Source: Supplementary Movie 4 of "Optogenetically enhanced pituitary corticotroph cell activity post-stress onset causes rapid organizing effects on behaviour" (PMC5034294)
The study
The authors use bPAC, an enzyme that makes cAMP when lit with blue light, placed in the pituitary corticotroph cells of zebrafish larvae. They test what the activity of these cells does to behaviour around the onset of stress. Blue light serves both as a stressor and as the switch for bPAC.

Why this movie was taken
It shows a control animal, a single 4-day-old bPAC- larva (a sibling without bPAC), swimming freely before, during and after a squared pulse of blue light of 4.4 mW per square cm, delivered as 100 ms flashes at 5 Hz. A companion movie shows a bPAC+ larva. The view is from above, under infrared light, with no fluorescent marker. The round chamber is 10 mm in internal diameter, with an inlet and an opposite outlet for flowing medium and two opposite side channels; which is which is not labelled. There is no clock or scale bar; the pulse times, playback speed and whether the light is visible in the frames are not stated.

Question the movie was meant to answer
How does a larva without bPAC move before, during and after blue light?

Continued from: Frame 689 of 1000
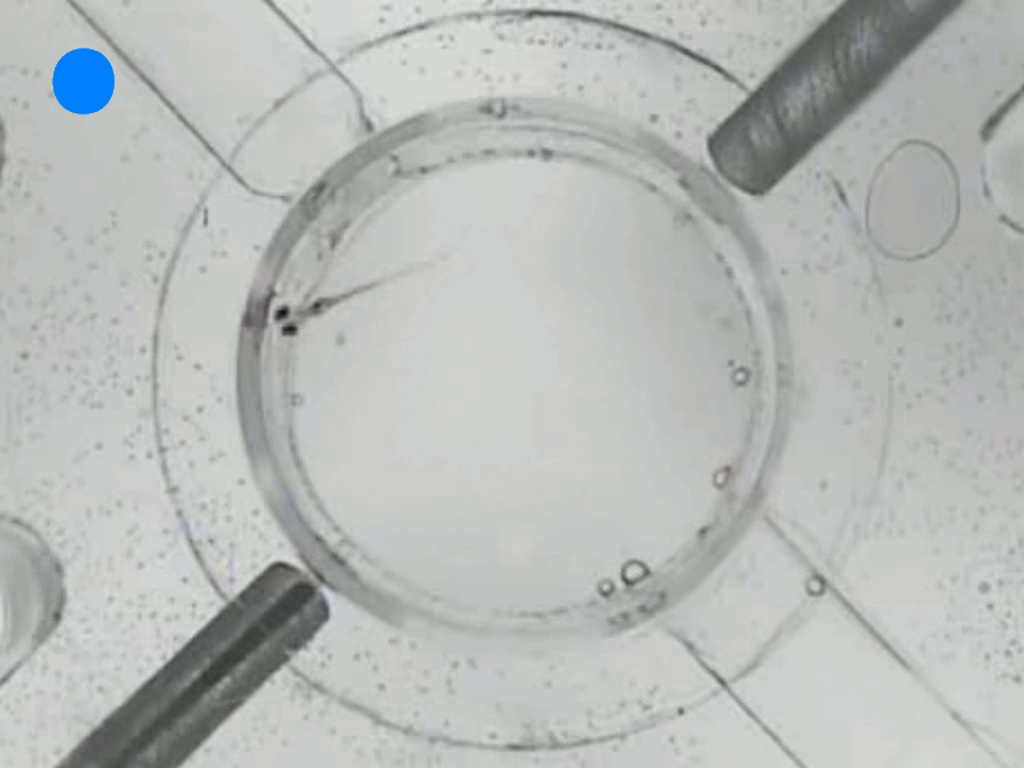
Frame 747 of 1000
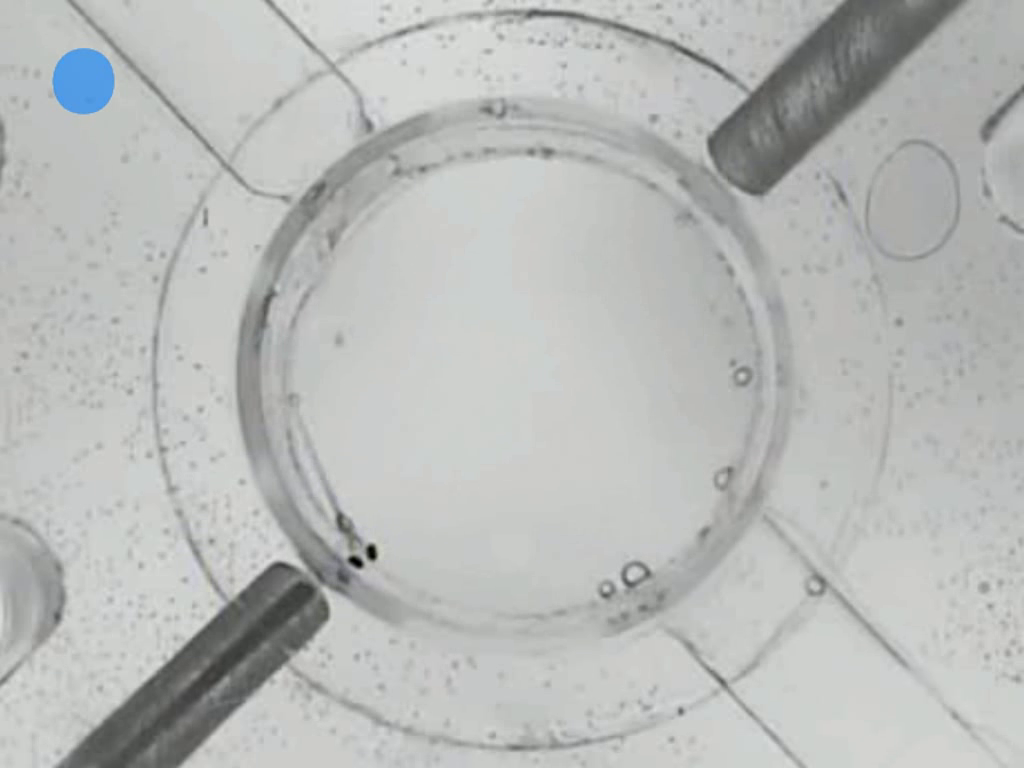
The larva returns to wall-following at a modest pace, and the marker disc begins to fade only at the end, so the presumed pulse is just ending. Facing the wall after its crossing, it turns left step by step by about 85 degrees and moves roughly one and three-quarter body lengths along the edge, wall on its right. Half a dozen bouts do this, about as frequent as during the circling but mostly very short: the first ones barely shift it, and the later ones reach about a third of a body length.

The gradual turn, without a sharp bend, looks like low-amplitude slow swimming redirected by the wall through touch, lateral-line or visual input, rather than escape. Because bouts come as often as before, there is little sign that arousal is waning; what has dropped is the distance gained per bout. Meeting the wall head-on, as early in the pulse, probably limits progress until the body lies along it. No abrupt stop accompanies the start of the fade, but too little time has passed to judge a light-off response. Hormonal effects of its own stress axis could outlast the light.

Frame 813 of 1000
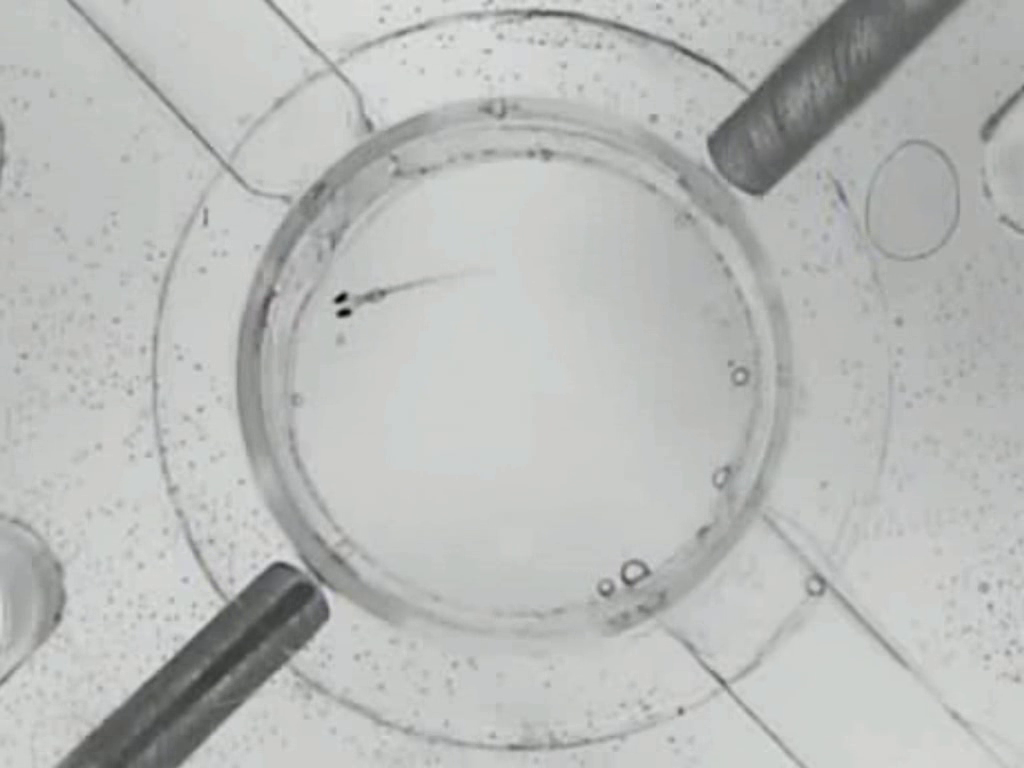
The presumed end of the blue light coincides with a rapid chain of vigorous bouts that carries the larva off the wall, and it then settles into single bouts in open water. As the marker disc vanishes, a first bout takes it about half a body length on along the wall. Only a few frames later, a stronger one turns it left by roughly 95 degrees and drives it well over a body length into the chamber. A third turns it left by another 55 degrees. After a long, slowing glide, two more left bouts of about 55 and 35 degrees follow, with a rest between.

In other work, sudden darkening evokes a high-amplitude O-bend turn (PMC10727501), and the second bout may be one, although no bend is resolved and the larva also left the wall in a fast bout with the light on. Five left turns in succession, mostly away from the wall, also fit the local search that follows light loss in other larvae, which uses same-direction turns and needs the retina to start (PMC5267475). The earlier left-turning run in baseline shows that such a sequence can arise without light-off. The larger bouts contrast with the short ones under light.

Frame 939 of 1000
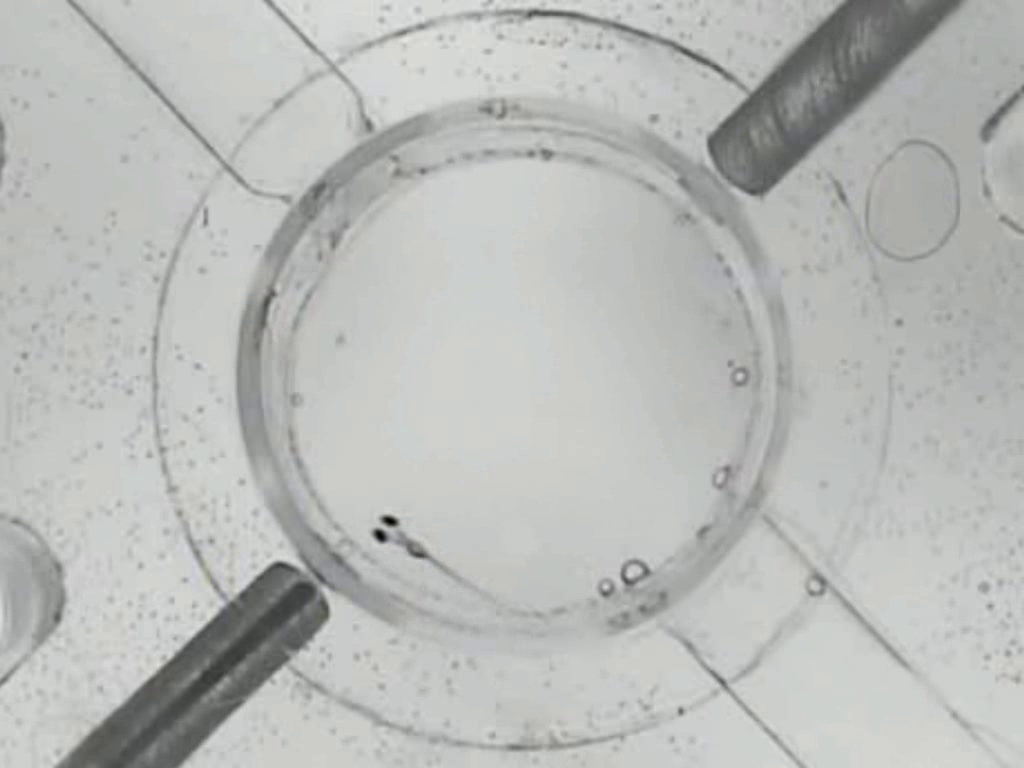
The larva swims widely again although the marker disc is gone and the light presumably off, so the rests in the last interval were only a lull. Eight bouts carry it nearly eight body lengths, much like the baseline loop. Bouts are again spaced and long, typically about two thirds of a body length, as before the light. The longest, some two body lengths, sweeps it past the far wall; it then cuts through the interior and returns to the wall.

The larva now circles the other way, wall on its left wherever it follows the edge. Two bouts at the start turn it right by about 95 and 75 degrees, and right turns follow, interrupted by one left turn of about 35 degrees that brings it back to face the wall. The left bias has therefore probably switched, as hindbrain turning states do, although the curved wall could sustain the direction once chosen. The change of side also ends any same-direction search after light-off.

The return to longer, rarer bouts supports the idea that light had shortened them. Increased movement after light-off is known from other larvae (PMC3644639), and both eyes and deep-brain photoreceptors can drive it (PMC5267475). Here the distance is only about baseline, so ordinary spontaneous swimming also explains it.

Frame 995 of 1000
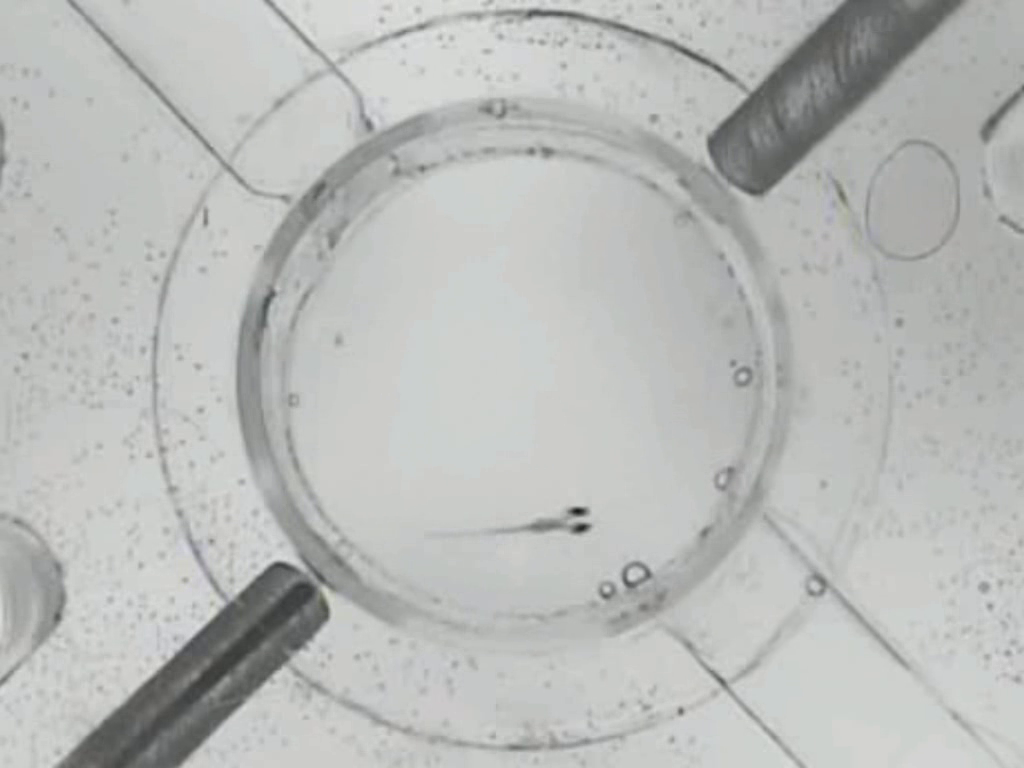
The larva keeps swimming after the presumed end of the light, now in mixed small and large bouts separated by near-rests. It glides almost to a halt, turns left by about 45 degrees to face the wall, and rests there with its trunk straight. A second small bout pivots it left by about 40 degrees with little progress. A stronger one then turns it left by about 60 degrees and carries it some three-quarters of a body length along the edge. After another rest, a fast bout turns it left by about 60 degrees and sends it about a body length into open water.

The right-turning spell has ended, so my proposed switch of hindbrain bias was brief at most, or the wall imposed it. These four left turns could reflect renewed left bias, although wall contact may have triggered most of them. The two weak bouts made facing the wall show again that this posture limits progress with or without light.

The pace is only modestly below the preceding spell and close to baseline. Bouts remain more widely spaced than under light. Travel thus varies within each phase, so spontaneous alternation explains most of it; modest light-driven or endogenous stress effects cannot be excluded in one animal.

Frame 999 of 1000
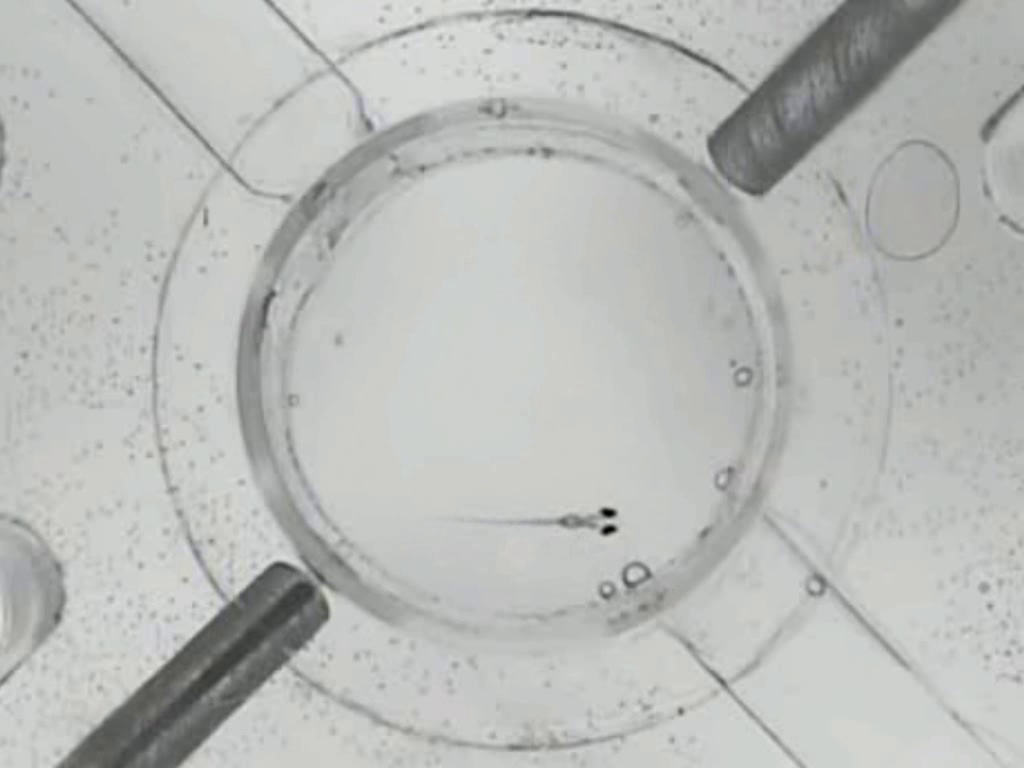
The larva ends the movie coasting out of its last bout, as descending drive to the spinal circuits probably stops and water drag takes over. It advances roughly a tenth of a body length in the first frame step but only about half that over the next three, while its eyes and trunk sharpen as it slows. Its trunk stays straight with no visible tail beat, and its heading drifts right by only about 5 degrees. This drift is too small to count as a new turn or to test the left bias.

The larva is therefore still alternating between bouts and near-rests after the presumed light-off, with no escape and no lasting arrest. Across the movie, this bPAC- larva ranged widely before, during and after the pulse. Its most persistent wall-circling came under light, perhaps from photoreceptor-driven arousal, but one animal cannot separate this from spontaneous variation. ACTH and cortisol remain unseen, so their part here is unknown.

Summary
This control larva swims in bouts. Known hindbrain and midbrain circuits drive alternating trunk-muscle contractions, then the body glides or rests. Light can reach these circuits through the eyes and deep-brain photoreceptors. Its own stress axis could respond too, but without bPAC, blue light cannot directly raise cAMP in its corticotrophs.

Times are frame numbers, because playback speed is unknown. The larva bouted along the wall by frame 39, looped across the chamber by 165 and settled at the wall from about 187. The marker disc, presumably light-on, faded in at 251-259, with no immediate burst. Until 391 its bouts barely moved it. It then travelled about eight body lengths by 517 and kept circling until about 665. It paused, crossed open water by 689, then followed the wall as the disc faded at 743-751. A chain of left-turning bouts accompanied light-off (749-767). Wide swimming followed (to 939), then mixed bouts and a final glide (995-999).

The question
The movie answers this for one animal. Before light, the larva makes about 7 bouts per 100 frames, each typically 0.7 body lengths. Early in the light (259-391), bout rate is unchanged but each covers less than 0.2 body lengths, so travel falls to about a third. From 391 to 743 bouts are more frequent (about 10 per 100) but shorter (0.4), and travel returns to baseline. After light-off, bouts resemble baseline again (6-7 per 100, about 0.65), with no lasting arrest. The head stays near the wall for 98% of the light period, against about 59% before and 58% after.

A causal effect of light is not shown: light timing is inferred from an added disc, and this is one animal. In the companion movie, the bPAC+ larva also makes little headway early in the light, so that part need not involve bPAC. Unlike this control, it then swims in a very fast spell late in the light and makes no bouts after light-off. One pair cannot establish a bPAC effect.

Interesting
First, early in the light, distance per bout fell while bout rate held (259-391). This fits the known drop in locomotion at blue-light onset (PMC3644639). Confidence is moderate: travel was below every equally long stretch before or after the light, but the larva faced the wall. Many larvae with sham pulses and real timestamps, started away from walls, would test it.

Second, later light brought short, frequent bouts that lengthened again afterwards. Larvae in light are known to swim this way (PMC13678715). Confidence is low to moderate: wall-following bouts before light were longer, so the wall alone is a poor explanation, but this is one larva. Continuous wall-keeping could be stress-related thigmotaxis, yet it began before the disc appeared. Larger arenas, opsin mutants, and larvae lacking ACTH signalling or glucocorticoid receptors could separate these.

Third, three quick bouts totalling about 170 degrees of left turn accompanied light-off, the second about 95 degrees alone. It could be an O-bend followed by same-direction light search (PMC5267475). Confidence is low: no bend is resolved and left-turning runs also occurred before light. High-speed imaging across repeated light-offs, with and without eyes, would show bend shape and latency.

